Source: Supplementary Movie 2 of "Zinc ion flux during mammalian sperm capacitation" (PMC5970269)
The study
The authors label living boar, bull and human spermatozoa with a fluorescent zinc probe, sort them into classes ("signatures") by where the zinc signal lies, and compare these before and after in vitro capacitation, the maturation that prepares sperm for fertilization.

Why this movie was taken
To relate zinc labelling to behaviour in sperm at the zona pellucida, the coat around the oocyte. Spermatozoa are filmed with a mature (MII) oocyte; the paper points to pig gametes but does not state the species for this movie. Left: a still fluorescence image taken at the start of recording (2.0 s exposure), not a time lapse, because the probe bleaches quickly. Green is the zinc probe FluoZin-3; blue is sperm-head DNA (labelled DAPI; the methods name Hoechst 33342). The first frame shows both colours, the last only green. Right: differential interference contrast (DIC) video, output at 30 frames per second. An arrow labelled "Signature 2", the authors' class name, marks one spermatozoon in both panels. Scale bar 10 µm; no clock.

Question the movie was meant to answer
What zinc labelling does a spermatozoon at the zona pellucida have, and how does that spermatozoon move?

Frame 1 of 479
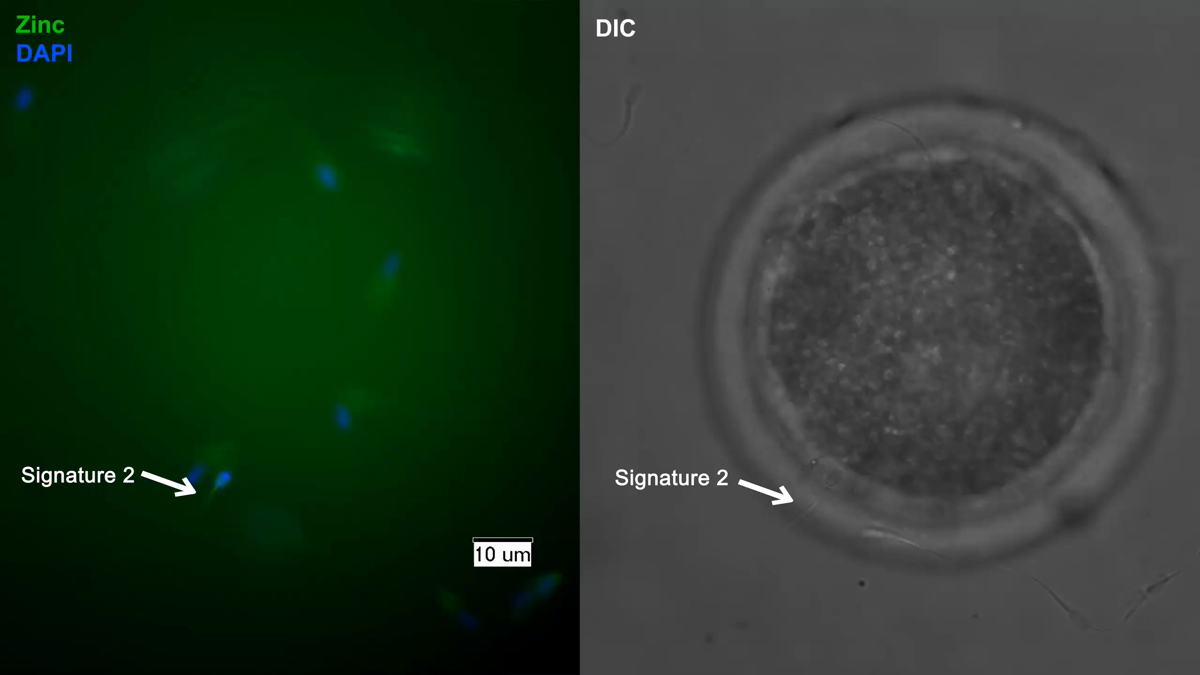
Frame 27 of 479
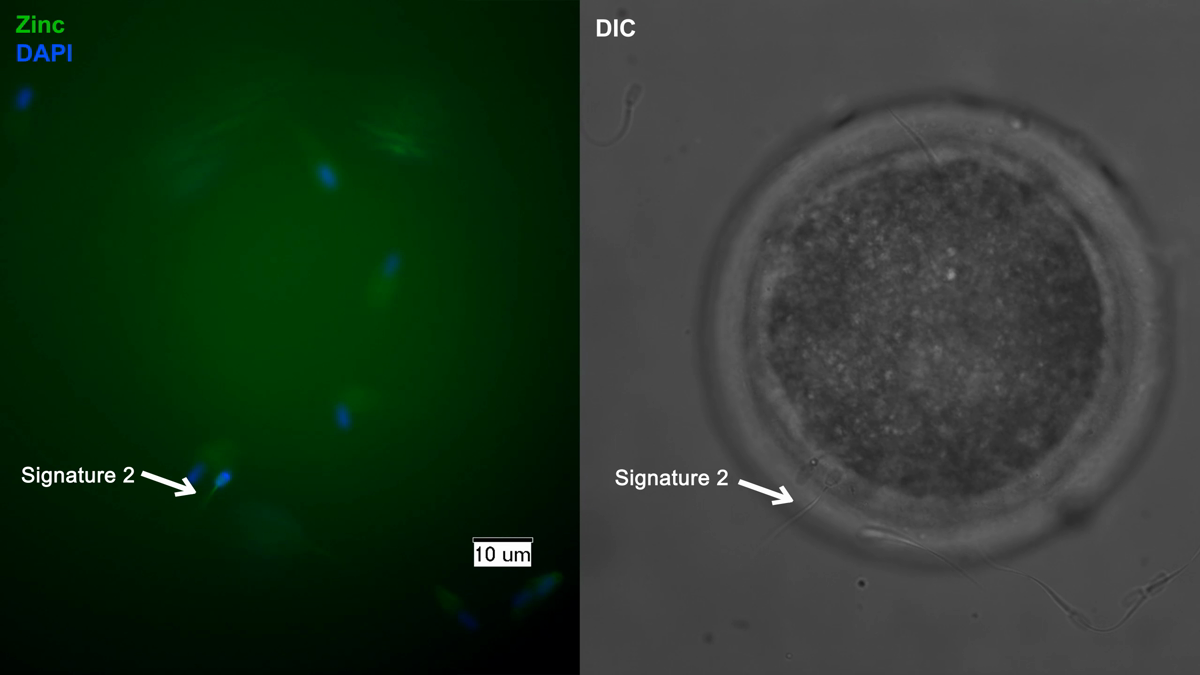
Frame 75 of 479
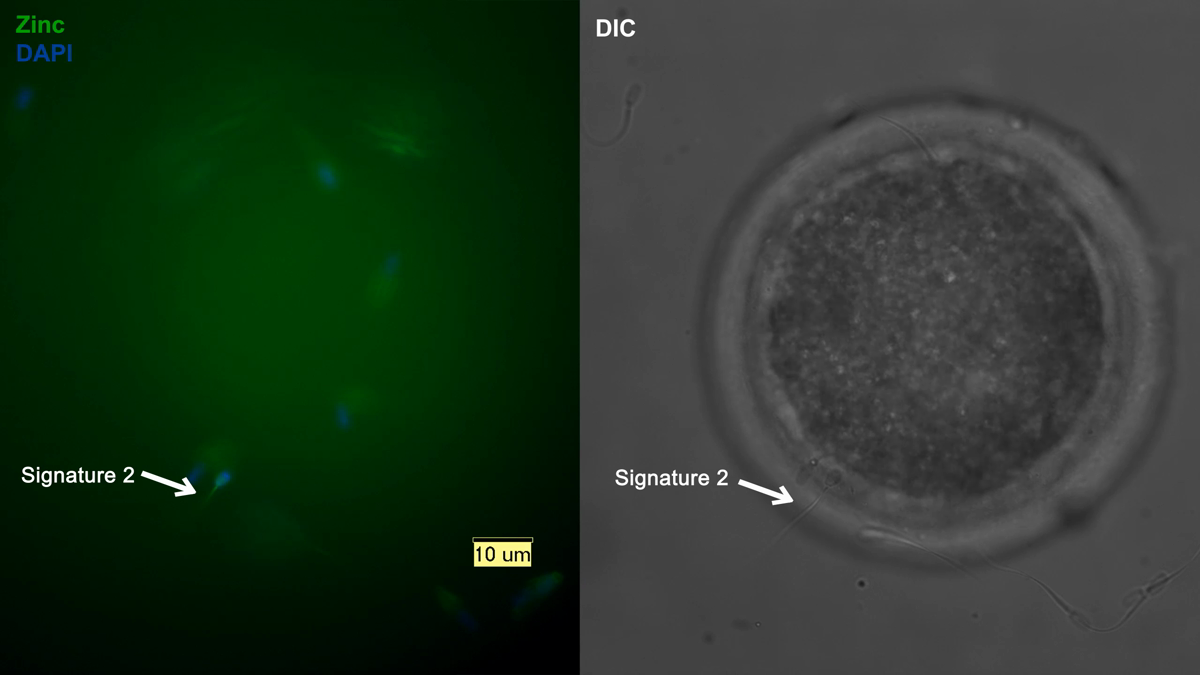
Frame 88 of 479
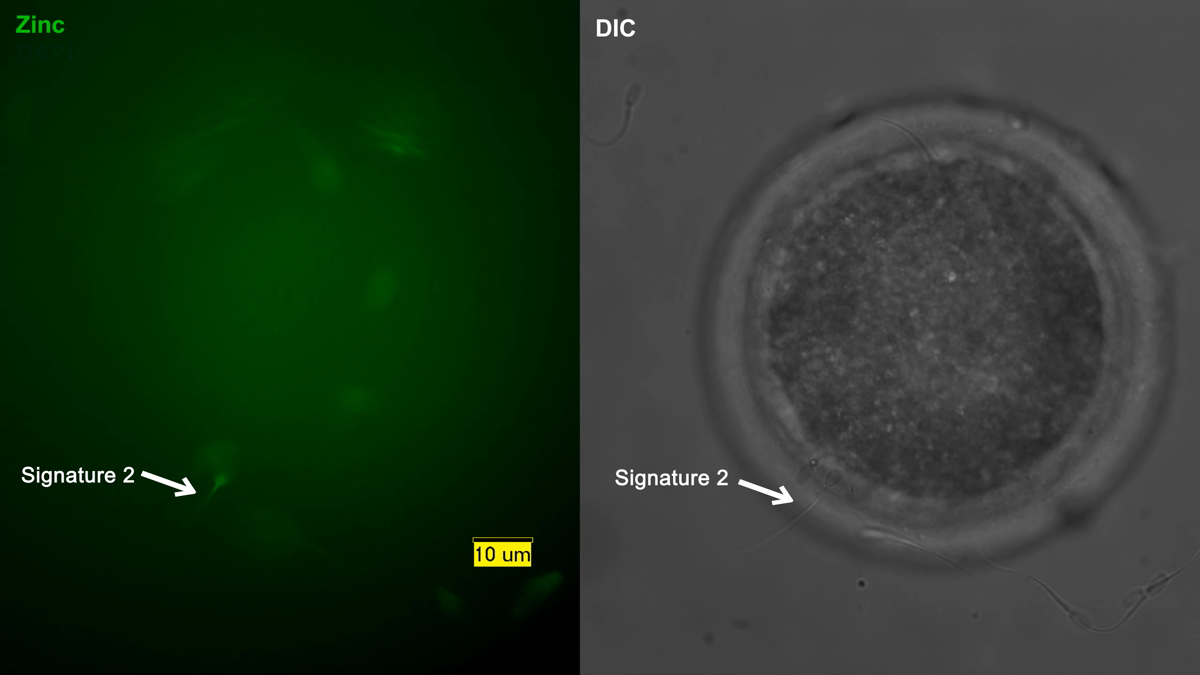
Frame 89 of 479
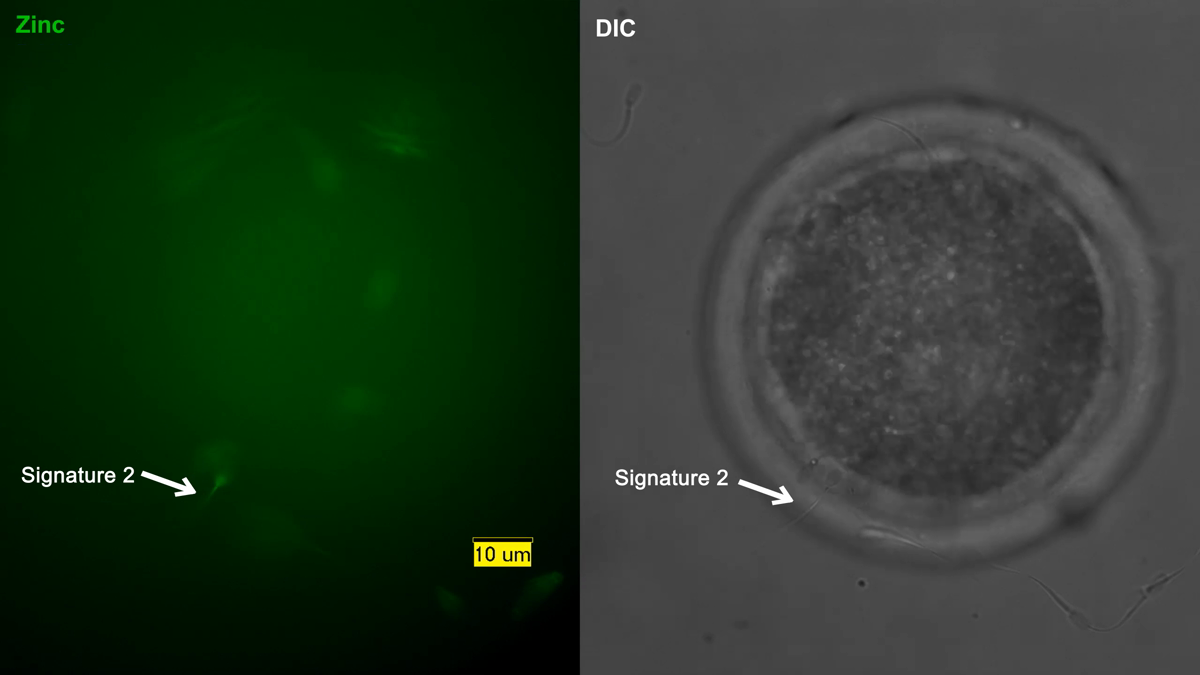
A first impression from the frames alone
The sharp zinc streak suggests that the marked sperm's probable midpiece barely moves while its outer tail beats. The still was exposed for 2.0 s, so any part that swings should smear. The marked streak stays thin and single. In DIC the flagellum next to the head keeps its direction while the outer tail flips. Both views suggest a stiff proximal flagellum and a distal beat. Hyperactivated tails usually have large proximal bends, so this argues against full hyperactivation in this Signature 2 cell or points to mechanical clamping. The fan-like streaks elsewhere look swept and could belong to a sperm with a mobile midpiece. Calling the streak a midpiece is an inference, and the sperm could have been quieter during the still.

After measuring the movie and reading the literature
Anchored sperm's tail base moves least
In the video of a sperm at the egg coat, the tail hardly moves near the head and swings more farther out, but the zinc still offered as further proof is sharp only near the head and widens into a small fan.

What cannot be tested comes first. The claim of a stiff or clamped midpiece needs fluorescence and DIC taken together, or the same sperm free and then bound. Neither exists, and no other movie contains an oocyte. Cause is inference.

Seen: in DIC, 2 of 2 zona-associated sperm tracked, on one oocyte, have a nearly still tail base and a larger sweep farther out. For the marked sperm the lateral SD rises from 0.24 px at 10 px from the neck to 0.50 at 30 and 2.84 at 64. The second rises from 0.26 to 1.90 px over 6-42 px, not steadily. The clip is about 86 frames, looped, and repeats correlate only 0.65 at best, so small values include tracking noise.

The zinc still does not give the independent support claimed. The marked streak is 3.1 px wide near the head but 7-10 px at 24-27 px, ending near 30-33 px. DIC motion predicts only 3.2-3.3 px. Defocus or a stronger beat during the still could explain this; I cannot separate them.

Across movies, still and DIC agree in 3 of 5 sperm and disagree in 2. Signature 3 (immotile, narrow) and Signature 2 (moving, fanned) in MOESM7 agree, as does Signature 2 in MOESM6. Signature 1 in MOESM6 is narrow in the still yet sweeps 8-14 px in its repeated DIC clip. The authors say cells move between channels. The far-side fans have no sharp head or DIC partner.

Best explanation: a held head limits motion near it (about 70%). Against a special role of the egg coat, 3 of 3 moving sperm away from it also sweep more distally; what differs is the still base. The same pattern and cause are described for head-tethered human sperm (PMC5680276), and flagellum restriction by the zona in mouse (PMC12894720). Midpiece stiffness and zona contact remain possible contributors. Hyperactivation cannot be judged: capture rate is unstated and tethering alters the beat; a reviewer raised a related doubt.

The paper states the blur principle for another sperm (movie description) but, in what I read, measures no tail amplitude. Only Fig. 1 was opened; Figs 2-6 were judged by caption. The scale bar (57 px) is probably wrong about twofold, by inference from oocyte size.

The result is ordinary: real in DIC for two sperm, over-read in the still.

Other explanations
1. Not fully hyperactivated: about 25%, not exclusive. For: 5-95% sweep at the midpiece end over midpiece length is about 0.05 (1.6/30), against 0.26 (21/80) in MOESM7 Signature 2, n = 1 each. Against: that cell pivots at its neck (SD 3.2 px at 10 px). A reviewer doubted hyperactivation in the movies generally.
2. Zona clamps the proximal tail: about 30% as a contributor. For: the quiet part overlies the zona in projection; flagellum entrapment in mouse zona restricts motion (PMC12894720). Against: overlap is not embedding; no step in sweep was seen at the zona edge.
3. Intrinsic midpiece stiffness: established for mammalian sperm, likely contributes, not separable here.
4. Streak widening by defocus, about 50%; by a larger beat during the still, about 40%; by low contrast and compression, about 10%. Against defocus: the DIC ridge broadens little to 60 px, but its contrast falls from about 13 to 4 grey levels, so this is weak evidence. DIC frame exposure is unknown; motion blur inside a frame could hide movement.

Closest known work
Nearest: PMC5680276 (passages opened): human sperm tethered by the head; amplitudes smaller in the midpiece because of the tethering constraint and head drag, larger toward the tip. Same pattern; differs in species and in having no oocyte. What is left as new is only that a pig sperm at the zona looks alike in one clip (2 sperm).
PMC12894720 (passages opened): mouse flagellum trapped in the zona is strongly restricted; those sperm have already entered the perivitelline space.
PMC5134015 (passages opened): models hyperactivated sperm adhering to surfaces such as the zona.
PMC8159377 (passages opened): high-resolution beat of tethered mouse sperm; a method that could settle this.
PMC7139966 (passages opened): authors' follow-up on zinc signatures and zona; no beat measurement in the passages read.

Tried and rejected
Registering DIC and fluorescence on the neighbouring head: partly hidden by the arrow. One beat frequency: several comparable peaks. Streak shoulders as beat turning points: seen at about 16 px only, with compression blocks. Far-side fans as a comparison: no sharp head or DIC partner. MOESM6 Signature 1 at 80 px in a check: tracker locked (SD 0.0), excluded; 20-70 px in a check used. The identical values in all 60-frame windows of a check show that the MOESM6 clip itself repeats, so these windows are one sample and not independent; I earlier wrote them as every window.

